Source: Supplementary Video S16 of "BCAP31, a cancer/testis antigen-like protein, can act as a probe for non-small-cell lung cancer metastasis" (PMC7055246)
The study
The authors lower or raise BCAP31, an endoplasmic reticulum protein, in three human lung cancer cell lines (A549, PLA-801D, GLC-82) and compare the behaviour of the cells with that of matched controls.

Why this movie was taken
It is one of 23 live recordings, one per cell line and condition. By the order in the supplement this one is PLS: PLA-801D cells stably transfected by lentivirus to reduce BCAP31; the matched control (PLN) is a separate video. Cells are unlabelled and imaged by digital holographic microscopy (HoloMonitor M4, 635 nm diode laser). The single panel is a tilted perspective view. Grey level follows the printed scale, 0 (black) to 12 µm (white), presumably optical thickness, not a fluorescent marker. Printed length bar 200 µm. The methods state imaging every 15 min for 96 h; no clock is printed and about 97 frames are distinct, so the interval and time span of this file are unsure.

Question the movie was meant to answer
How do these cells move, and what are their shape, area and thickness over time?

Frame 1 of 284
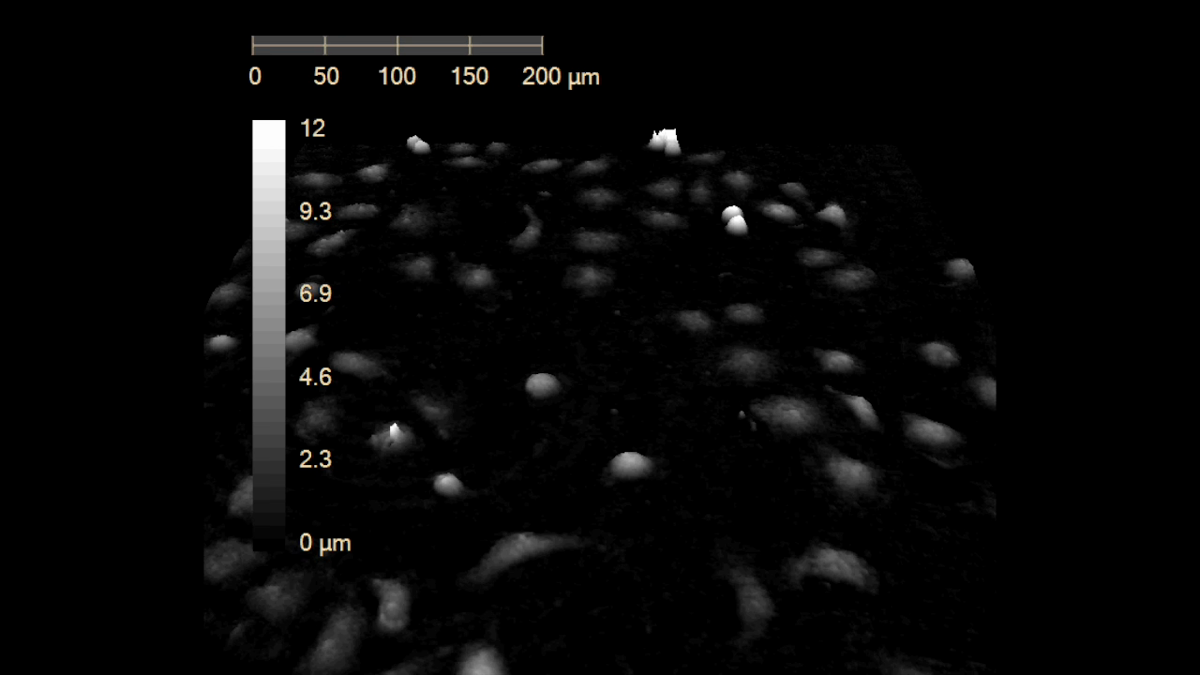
These are PLA-801D lung cancer cells growing as a sparse, mostly single-cell layer, with BCAP31 stably reduced. BCAP31 sits in the ER membrane, where other work shows it helps sort membrane proteins for export and, when cleaved by caspases, carries death signals toward mitochondria. Its loss could therefore alter the supply of adhesion and signalling proteins, and so movement, spreading, division or survival. Adherent cells normally crawl by pushing out actin-rich lamellae, gripping the substrate through integrins and contracting the rear with myosin; they round up to divide or when they detach. Brightness here follows the light's phase delay, so it reflects thickness and how densely packed the cell is.

Most cells are now attached and spread, with a low dome, probably nucleus and surrounding cytoplasm, thinning to margins almost too faint to see. Several are elongated, and one near the front is crescent-shaped, which suggests polarity, though one frame cannot show migration. A few are compact and much thicker. The touching pair of thick, round cells toward the back looks like daughters just after division, but two loosely attached or dying cells would look similar. Open substrate remains between cells, leaving room to move and proliferate. Any effect of BCAP31 loss needs the PLN control.

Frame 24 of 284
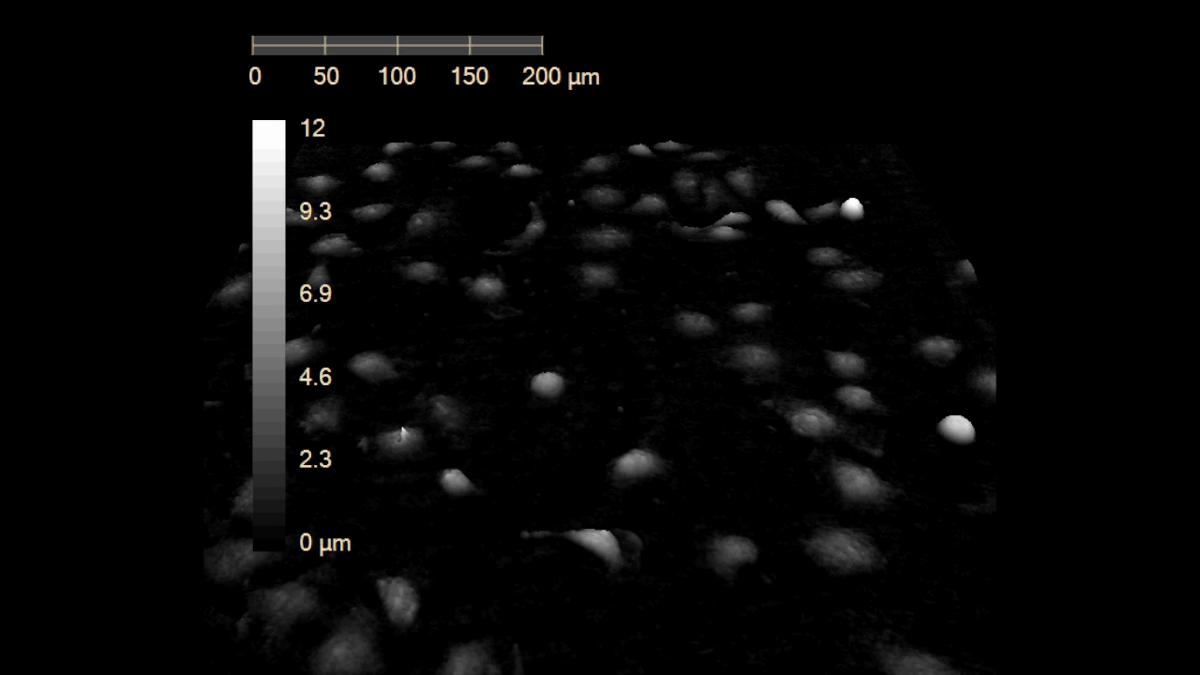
The two thick, round cells toward the back are respreading, which strongly favours daughters leaving mitosis over dying cells. The rear one flattens first and its sister follows, leaving both low, elongated and side by side. Daughters typically relax their stiff, rounded cortex and rebuild integrin adhesions after cytokinesis, probably the process here. The file holds each recorded image for about six frames, so this took four images, about an hour if the stated 15-minute interval applies.

Other cells go the opposite way. A neighbour to their right pulls in its thin skirt and gradually becomes a thick ball, while a spread cell near the right edge rounds up abruptly late in the interval. Both are probably entering mitosis, though detachment would look the same until they divide or respread.

The front crescent cell holds its arc, then its body thickens at one end and leaves a thin tail, consistent with contraction and forward movement against a still-attached rear. Most others reshape with little net travel, so these BCAP31-reduced cells can evidently still respread and remodel.

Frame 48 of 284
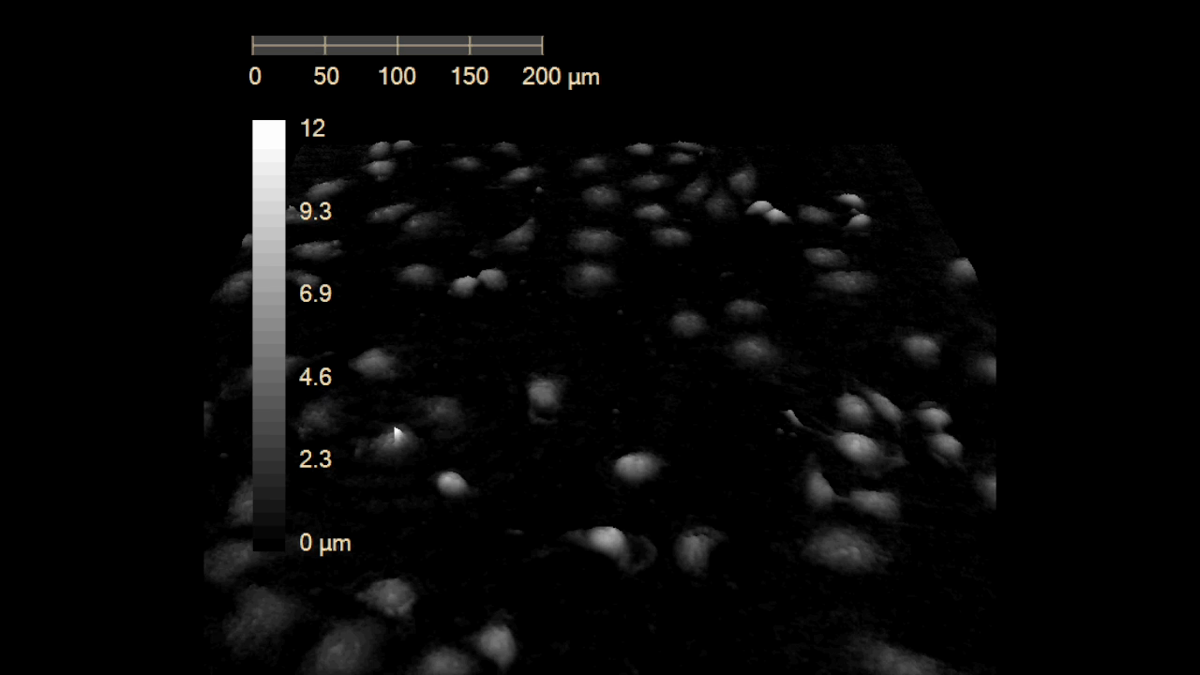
Division now dominates the back and right of the field. The two cells that rounded up earlier each split into paired daughters, confirming mitosis rather than detachment. Three more follow: a back neighbour, a spread cell at front right and one left of centre each become thick balls and then pairs. Mitotic cells typically loosen their adhesions and stiffen the actomyosin cortex, then constrict an equatorial furrow. The front-right cell goes from spread to round to two flattening daughters within three images, about 45 minutes if images are 15 minutes apart. BCAP31 reduction therefore still permits cytokinesis and respreading; whether it alters their rate needs PLN.

Beside these divisions, a spread cell shifts away from several thin, bead-tipped strands, probably retraction fibres still anchored at its rear, while a faint lamella extends ahead. The front crescent cell's tail shortens and leaves a faint remnant, supporting the earlier reading of delayed rear release. The clustering of divisions may be chance or partial cell-cycle synchrony.

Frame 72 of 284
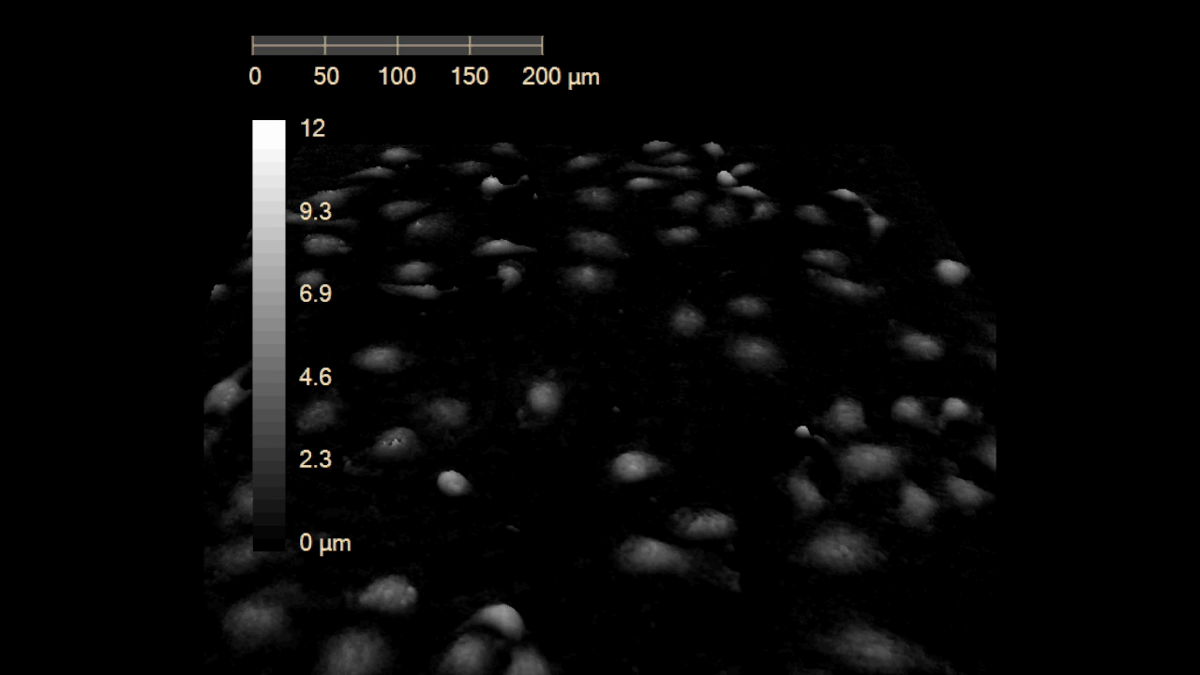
The daughters of the recent divisions are now separating and re-spreading. The pair left of centre loses thickness, one sister drawing out into a long, flat cell while the other stays more compact. In the right cluster, two cells joined by a thin strand move apart until it vanishes, probably a cytokinetic bridge being cut, though a stretched adhesion would look alike. Division continues at the back: one cell rounds up, splits within a few frames, and one daughter is already flattening while its sister stays thick. A cell at the right edge also rounds up, possibly the next mitosis.

The front crescent cell has released its rear, moved toward its neighbour and spread lower behind a broad lamella. The neighbour changes shape and shifts aside, perhaps in response to contact. The bead-tipped strands shorten into one thick bead, probably tail membrane left behind and rounding under tension. Two thick cells near the centre barely move, so motility varies widely between these BCAP31-reduced cells.

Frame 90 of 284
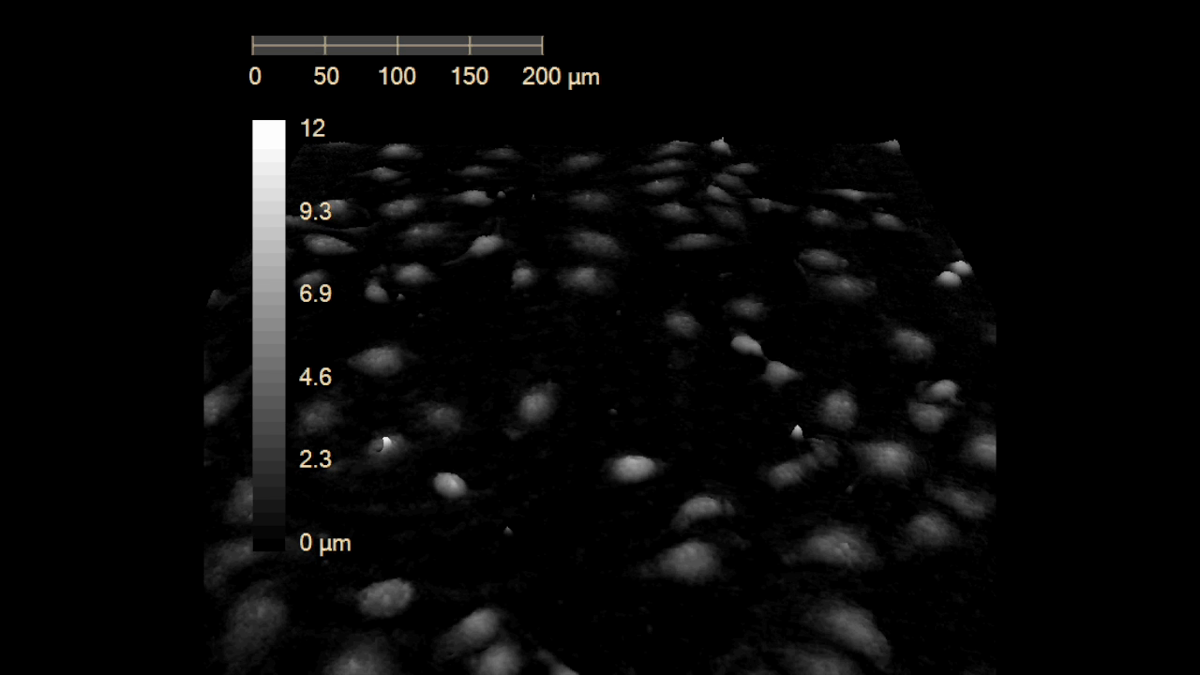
A spread cell right of centre now runs through a whole division. It pulls in its margin, becomes a compact oval and thickens to a bright ball. By the current frame it has split into two daughters still joined by a thin bridge, the midbody stage that usually precedes abscission. This took three images, about 45 minutes if they are 15 minutes apart. The round cell at the right edge also becomes a pair, confirming the suspected mitosis, while the late daughter at the back flattens.

Near the front, an elongated cell draws its trailing sheet into a compact dome, probably by actomyosin contraction. At right, one daughter of the earlier right-edge division meets a neighbour that is not its sister and partly overlaps it. The sister lies further forward as a long, thin sheet, so these daughters have already parted. The isolated bead stays put as its neighbour reorients, supporting shed tail membrane.

Neither of the two thick central cells has divided. The right-hand one has thickened slightly, so it may be contracting toward mitosis or may be a poorly spread interphase cell; the left one shows no trend. The sharp peak in one left-hand cell may be a phase-reconstruction error rather than real thickening.

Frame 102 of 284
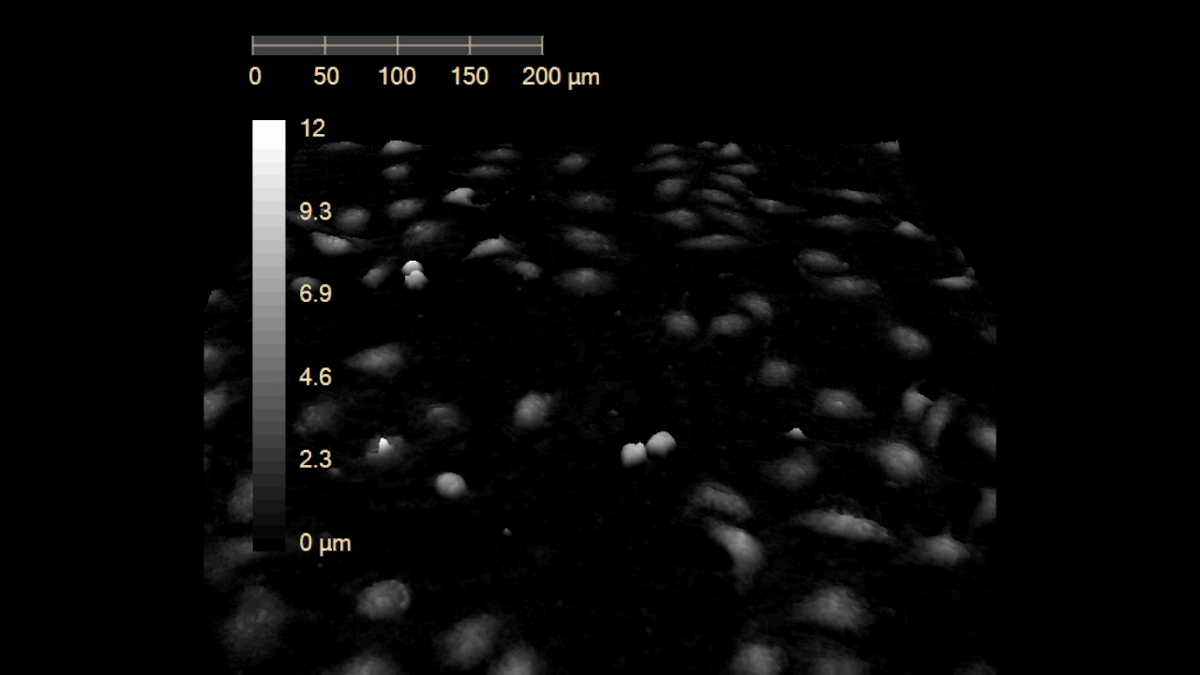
Two more cells complete mitosis. The right-hand thick central cell contracts from an oval to a very thick ball, then splits into two equal daughters, so its compact shape was at least partly preparation for division. A cell at left, toward the back, follows almost the same schedule. Both go from interphase shape to pair in two images, about 30 minutes if images are 15 minutes apart, so BCAP31 reduction does not visibly stall these divisions. The other thick central cell still stays compact.

The earlier bridged sisters have lost their visible link, consistent with abscission, and both flatten. One briefly fans into a crescent with a hollow facing its sister, then gathers beside a neighbour, suggesting rapid lamella-driven migration away. The right-edge daughters also flatten.

Near the front, a domed cell bends into a crescent and shifts sideways, probably polarising, while a broad neighbour narrows into a thick ridge. The bead sinks lower, with a fine strand running toward an adjacent cell, so it may be a tethered remnant rather than fully shed.

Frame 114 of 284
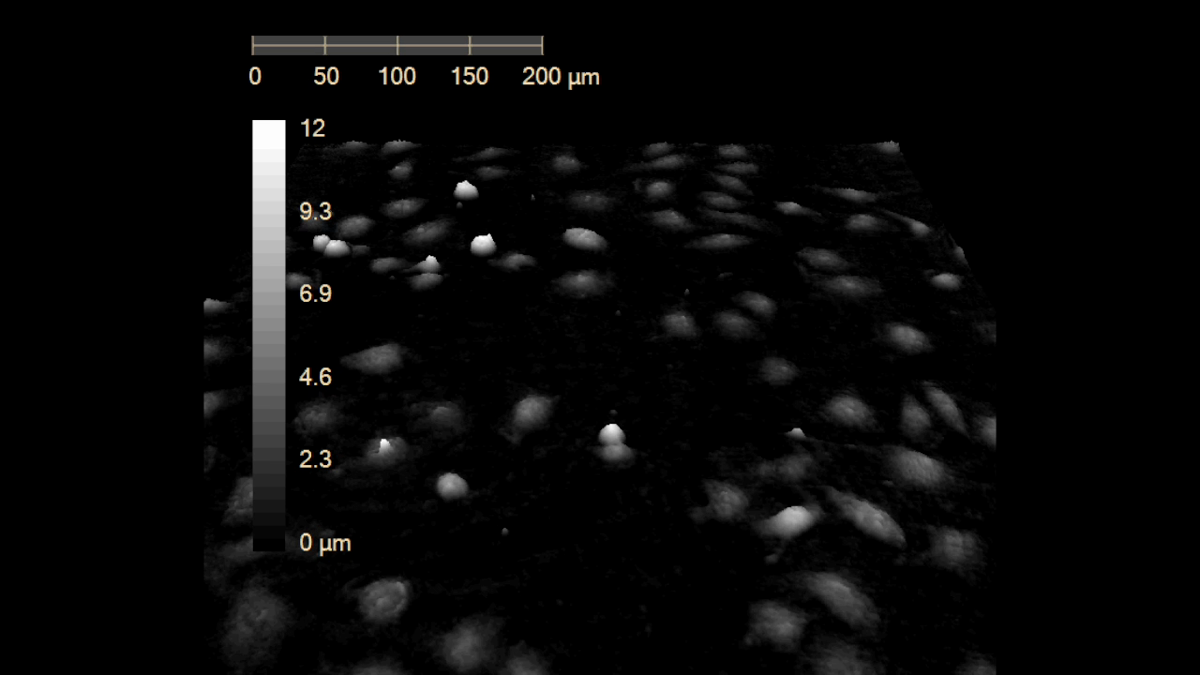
Mitosis now concentrates at the back left. One spread cell contracts to a thick ball, then splits into a touching pair by the current frame, while the pair from the previous division there loses thickness and spreads. Two neighbours also become thick balls, one only at the end, and a third thickens; these are probably entering mitosis, but only division would confirm it. The central daughters press together and swivel, then one flattens before its sister, so adhesion recovers unevenly between them.

Near the front, the crescent cell leaves its neighbour and moves right, thickening around a concave rear with two pointed corners, then becoming a compact oval trailing a short tail. This fits myosin contraction against a rear that is still partly held. The adjacent broad cell fans out, then narrows and turns, possibly a contact response. At right, the earlier daughter and the neighbour it had overlapped separate into parallel, elongated cells.

The left-hand cell's sharp peak disappears and returns, strengthening the case for a phase-reconstruction error.

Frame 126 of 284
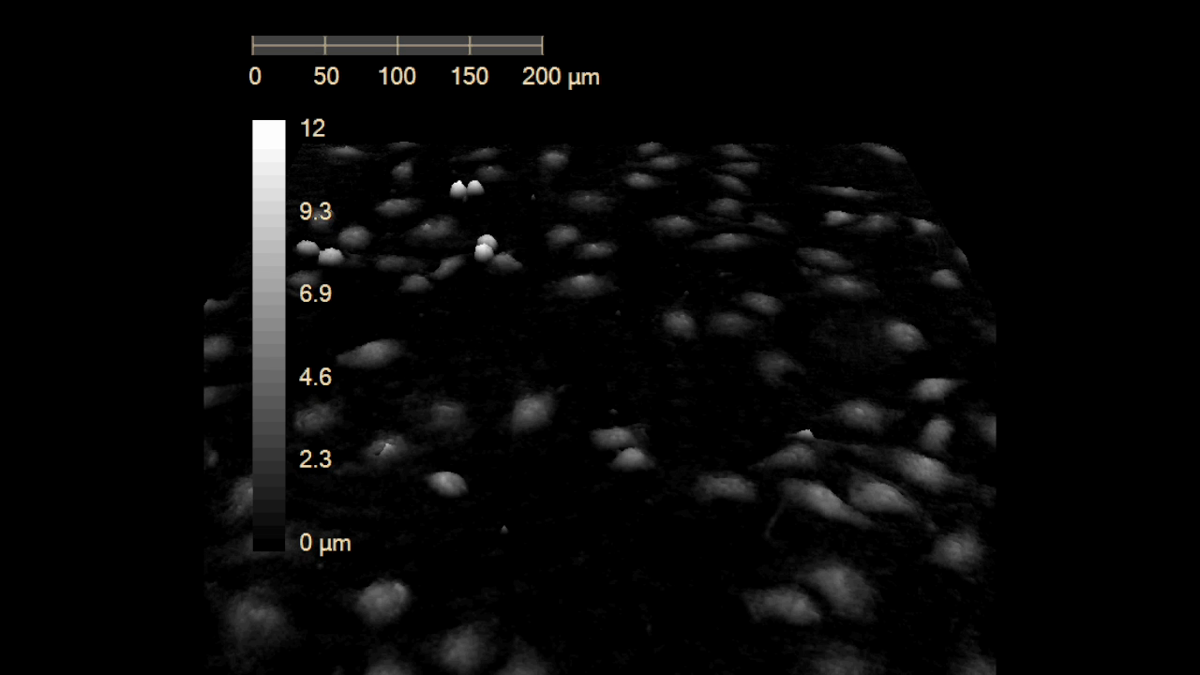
The back-left wave of mitosis resolves: the two thick balls and the thickening neighbour all divide, confirming last note's suspicion. The neighbour goes first, becoming a thick pair and then two low, separate cells by the current frame, while the balls split only at the end and remain tight, thick pairs. Cortical relaxation and readhesion can therefore be fast after cytokinesis in these BCAP31-reduced cells. The older pair at far left separates but stays thick, so recovery varies. The central daughters now both flatten and slide side by side.

Near the front, the crescent cell loses thickness, arches around a concave rear, then elongates with a long, thin, curved tail, which probably remains anchored as the body respreads. The two elongated cells at right shorten and move further apart.

The left-hand cell's sharp peak collapses to a dark crack without the cell changing shape, again favouring a phase-reconstruction error.

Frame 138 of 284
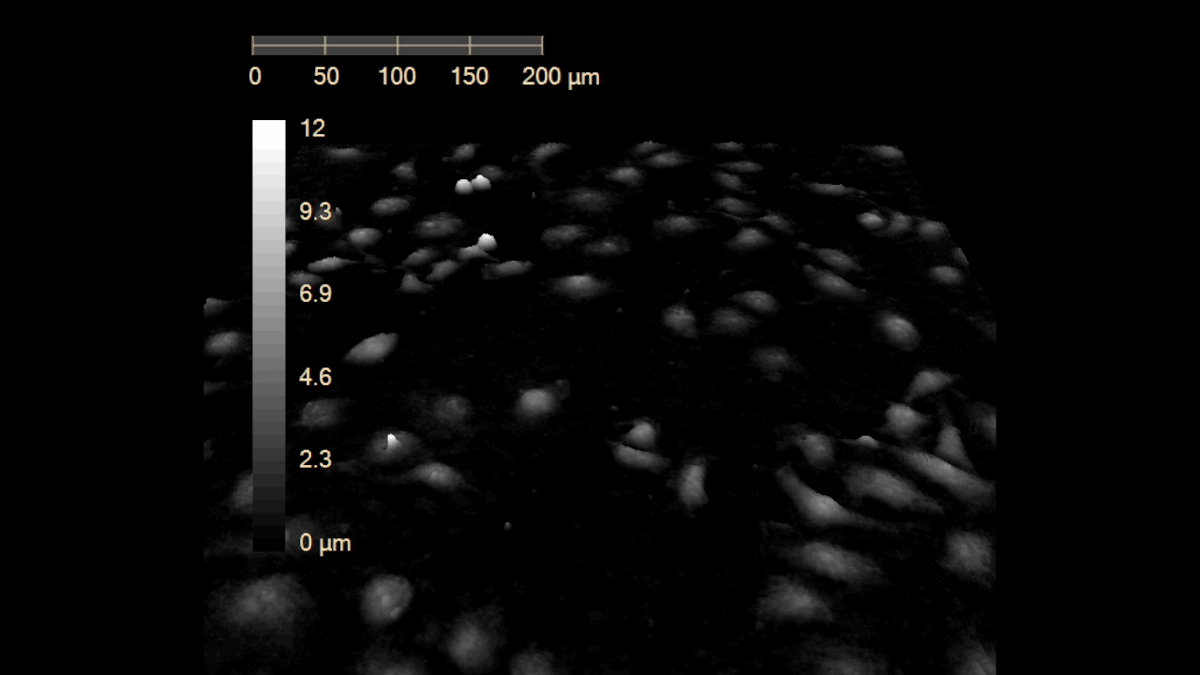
Migration and respreading now dominate, and no new cell clearly rounds up, so the recent wave of divisions has paused. At front right, the arched cell's long tail disappears early, leaving a thicker body with a concave edge and two pointed ends, consistent with rear adhesions giving way under myosin tension. Its broad left-hand neighbour compacts, turns upright and crawls away into open substrate. The bead slides along its strand toward the elongated cell to its right and becomes lower, favouring a still-connected remnant being reeled in over shed membrane.

At the back left, recovery from mitosis is uneven: the far-left daughters flatten, one member of a thick pair spreads while its sister stays round, and the other thick pair hardly relaxes. Adhesion and cortical softening are probably regulated cell by cell. The compact cell left of the central daughters spreads into a low spindle without dividing, supporting an interphase state. None of this can be credited to BCAP31 loss without PLN.

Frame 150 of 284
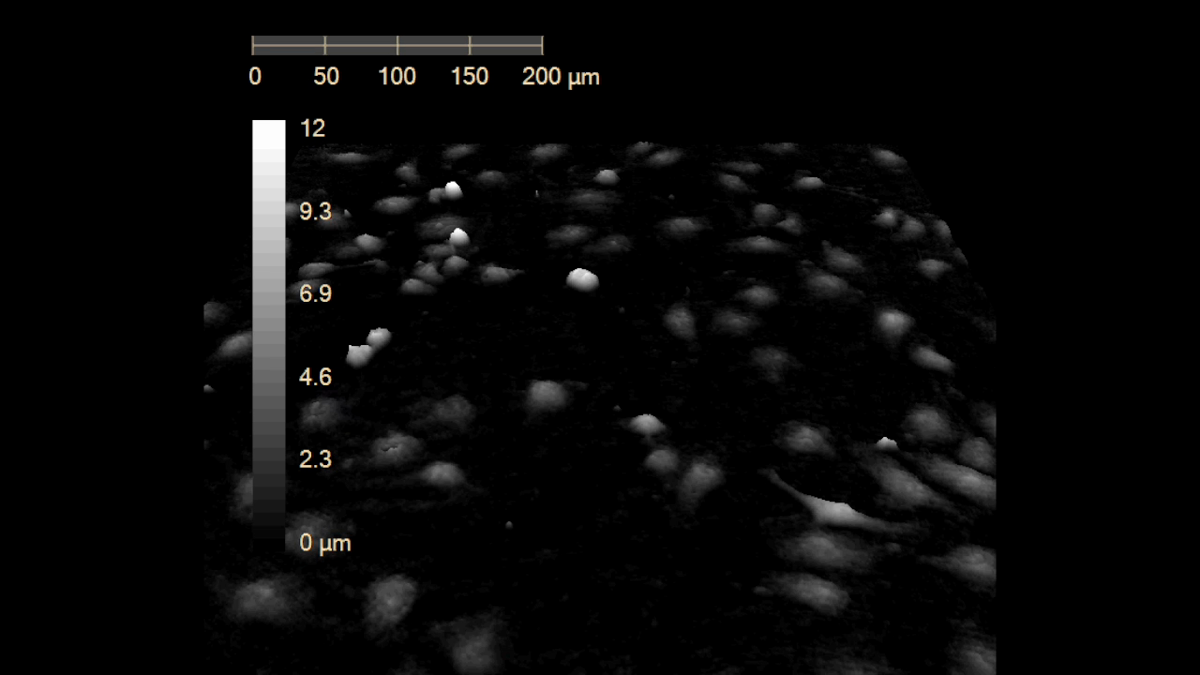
Mitosis resumes after only a brief pause. A thick oval cell just in front of the back-left cluster contracts to a ball and then splits into a touching pair, in two images, or about 30 minutes if they are 15 minutes apart. A second cell, right of that cluster, thickens steadily into a bright ball and is probably entering mitosis. In the rearmost postmitotic pair, one daughter flattens while its sister stays thick, so recovery is again unequal.

The central sisters part: one gathers into a compact dome, while the other moves up to the neighbouring cell in front.

At front right, the arched cell draws into a thick spindle with a long, thin process at each end. Probably both ends remain anchored while myosin tension narrows the cell, so it is stretched rather than advancing. The bead's strand becomes a double-peaked ridge, then collapses into one thicker bead closer to the right-hand cells. This fits a contracting remnant, but its lasting connection is now doubtful. Two touching cells behind it separate and become more compact.

